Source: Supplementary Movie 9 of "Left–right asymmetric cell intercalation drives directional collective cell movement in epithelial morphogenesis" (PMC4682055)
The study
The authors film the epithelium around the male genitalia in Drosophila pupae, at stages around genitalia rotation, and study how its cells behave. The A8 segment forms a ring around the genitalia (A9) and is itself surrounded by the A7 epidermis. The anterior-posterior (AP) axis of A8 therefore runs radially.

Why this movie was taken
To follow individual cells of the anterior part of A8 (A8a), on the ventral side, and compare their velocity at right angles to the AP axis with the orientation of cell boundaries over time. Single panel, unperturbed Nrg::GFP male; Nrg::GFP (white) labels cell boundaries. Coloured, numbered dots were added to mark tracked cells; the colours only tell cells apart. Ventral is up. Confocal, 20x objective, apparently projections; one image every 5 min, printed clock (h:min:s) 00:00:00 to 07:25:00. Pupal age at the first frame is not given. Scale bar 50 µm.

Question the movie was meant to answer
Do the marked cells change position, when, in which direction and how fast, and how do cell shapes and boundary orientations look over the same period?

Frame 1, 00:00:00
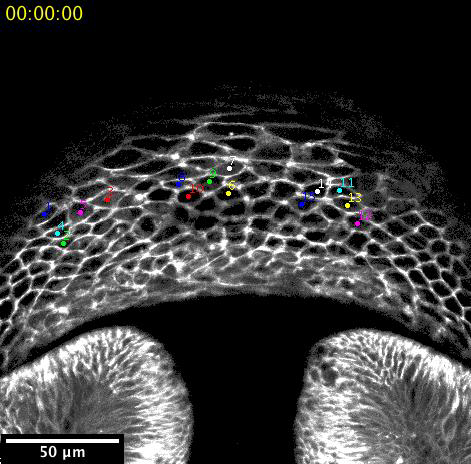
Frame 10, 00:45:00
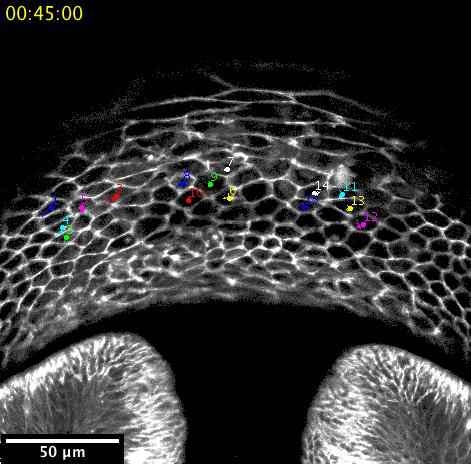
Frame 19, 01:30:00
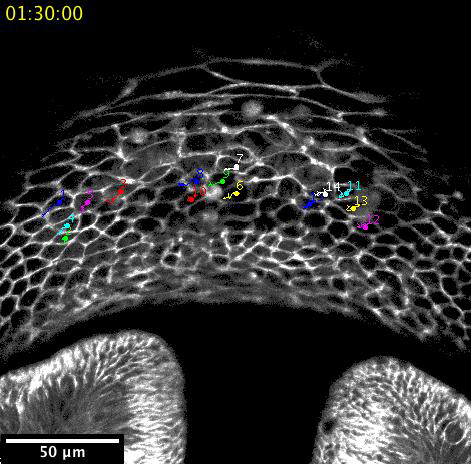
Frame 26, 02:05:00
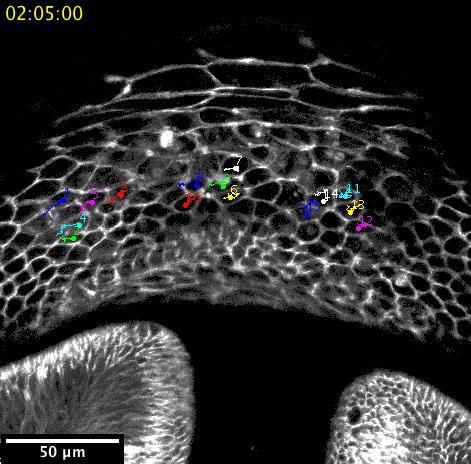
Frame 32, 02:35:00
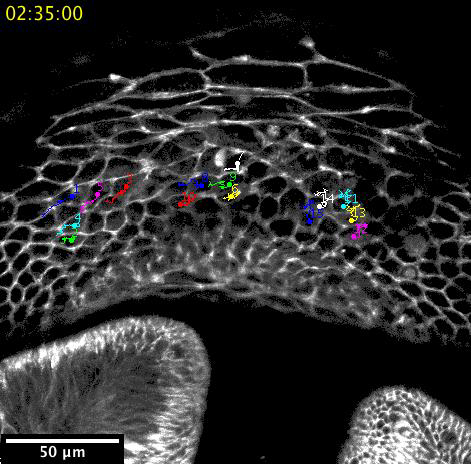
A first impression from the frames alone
One neighbouring cell pair turns about half a circle around itself while being carried along. Cell 4 starts radially outside cell 2, leads it by 03:50 with a shared boundary still visible, then falls inside it and ends level with it at 06:55. The centre-to-centre direction therefore turns clockwise by about half a turn. Steady uniform shear can swing a radial pair toward the circumference but not carry it through to the other side. That last step needs extra local rotation, a radial displacement of cell 4, or neighbours pushing between rows. The first swing happens during the slow, tangled phase and the second during fast flow, so two processes may be involved. Cells 8 and 10 instead separate, so a sheared contact seems to have more than one fate.

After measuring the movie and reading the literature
Two touching cells swap sides while being carried
In the sheet of cells circling a fly pupa's genitalia, one pair of neighbouring cells stayed together while the line joining them turned clockwise by about 140-170 degrees relative to the ring, more than the measured surrounding flow accounts for; it is a single pair and may be an extreme case of ordinary neighbour shuffling.

The test that would settle the cause, scoring every junction around the pair, was not done: the membranes are too poor in frames 50-77. What follows is one pair in one animal.

During genitalia rotation the A8 ring is carried clockwise while its cells change neighbours. Cell 4 starts directly outside cell 2, moves ahead of it by frames 47-49, then lies inside it by frame 84. In the image the joining line turns 214° clockwise, and the centres never lie more than 13 µm apart. Against the local radius of the ring the turn is 140-169°, depending on the fitted centre. Of eight marked pairs measured, only this one did so while staying together. With the marks removed, both cells and their shared membrane can be followed through most of the movie, with weak stretches at frames 38-40 and 71-77. A tracking swap is unlikely but not excluded.

The measured smooth flow does not explain it. Integrated over the movie, it turns the same starting vector only from 121° to 45°, about 140° short; ring-frame shear adds at most 24°. So something local is needed at the 15 µm scale of the flow windows. Shear between single cells could still hide inside them, and focus changes on a curved sheet could add to the radial shifts. The idea of two separate processes gained no support.

How unusual is it? In frames 1-50, over 40-frame windows, 0-1 of 31 automatically tracked neighbour pairs match it. Over 25 frames 6-9 of 92 do, and over 15 frames 20 of 236, half of them clockwise. After frame 50, 6-10 of 20 match over 15 frames but only 1-2 in the same sense, and just 4 pairs last 25 frames. So it is extreme over long windows and unremarkable over short ones. In Movie 2 one of ten marked pair combinations turned more than 60°, 74° the opposite way. In the authors' ring simulation 465 of 469 turns over 90° are counter-clockwise, because the outer border lags. The live pair's clockwise turn is only a lead, since live pairs turn both ways.

The paper pools these tracks into velocity, reports intercalation with contacts kept, and models shear by successive exchanges. In what was read it does not describe a turning pair. The nearest opened result is pair inversion of zebrafish hair cells, which is programmed. Best reading, with about 60% confidence and inferred rather than seen: ordinary neighbour rearrangement in a carried epithelium, caught in one strong example.

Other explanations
1) Shear plus ring curvature alone: about 15%. For: in frames 67-77 outer cells 1, 3, 5 advance slightly faster in angle than 2, 4, 6, 10 (about 16° vs 12.5-14° with the far centre; 25° vs 18-24° with the near one), the right sign, with cells 1, 5, 10 approximate. Cells in contact can tumble in shear (established knowledge), and cell-scale shear was not resolved. Against: affine prediction about 140° short; ring angle ends 50-68° past the tangent.
2) Focus or projection effect on a curved sheet: about 15% as a major contributor. For: radial shifts are about one cell and the tissue dims late. Against: both cells followed through most of the turn. No z-stack is available, so untestable here.
3) Tracking error or swap: about 5%. Against; weak points frames 38-40, 71-77.
4) Programmed pair rotation as in sibling hair cells: about 5%. No sibling or repeat evidence; not tested.

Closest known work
PMC10259515 (opened, passages), nearest in geometry: zebrafish sibling hair cells invert by rotating up to 180° about their shared centre, not correlated with tissue flow; about half of dyads invert. Different: programmed siblings, many pairs, no carrying ring. PMC4682055 (source, passages and figures opened): same tissue, neighbour exchange with adhesion kept; no pair angle. PMC5997448 and PMC5516087 (abstracts only): cell sliding in fly hindgut, and simulated remodelling waves in this tissue; no pair turn in either abstract. Left as new: only one example of a large pair turn in A8a.

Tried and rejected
Not done: junction-by-junction scoring around the pair, and pair counts over the full movie. A dynamic-programming dot tracker locked on static trails and was discarded. Greedy tracking with velocity prediction was kept for 2 and 4 (checked against); it failed late for 1, 5 and 10, whose late positions come from call-4 candidates at even frames plus a few hand-read or interpolated points. Cell 8 could not be tracked reliably, so the 8-versus-10 comparison was not tested. A population run stopped at frame 22 and was replaced. A first simulation count included grey border cells and used distance as contact; replaced by contact episodes. PIV and dot speeds agree broadly, differing by up to about 3 px per frame at the sampled frames.

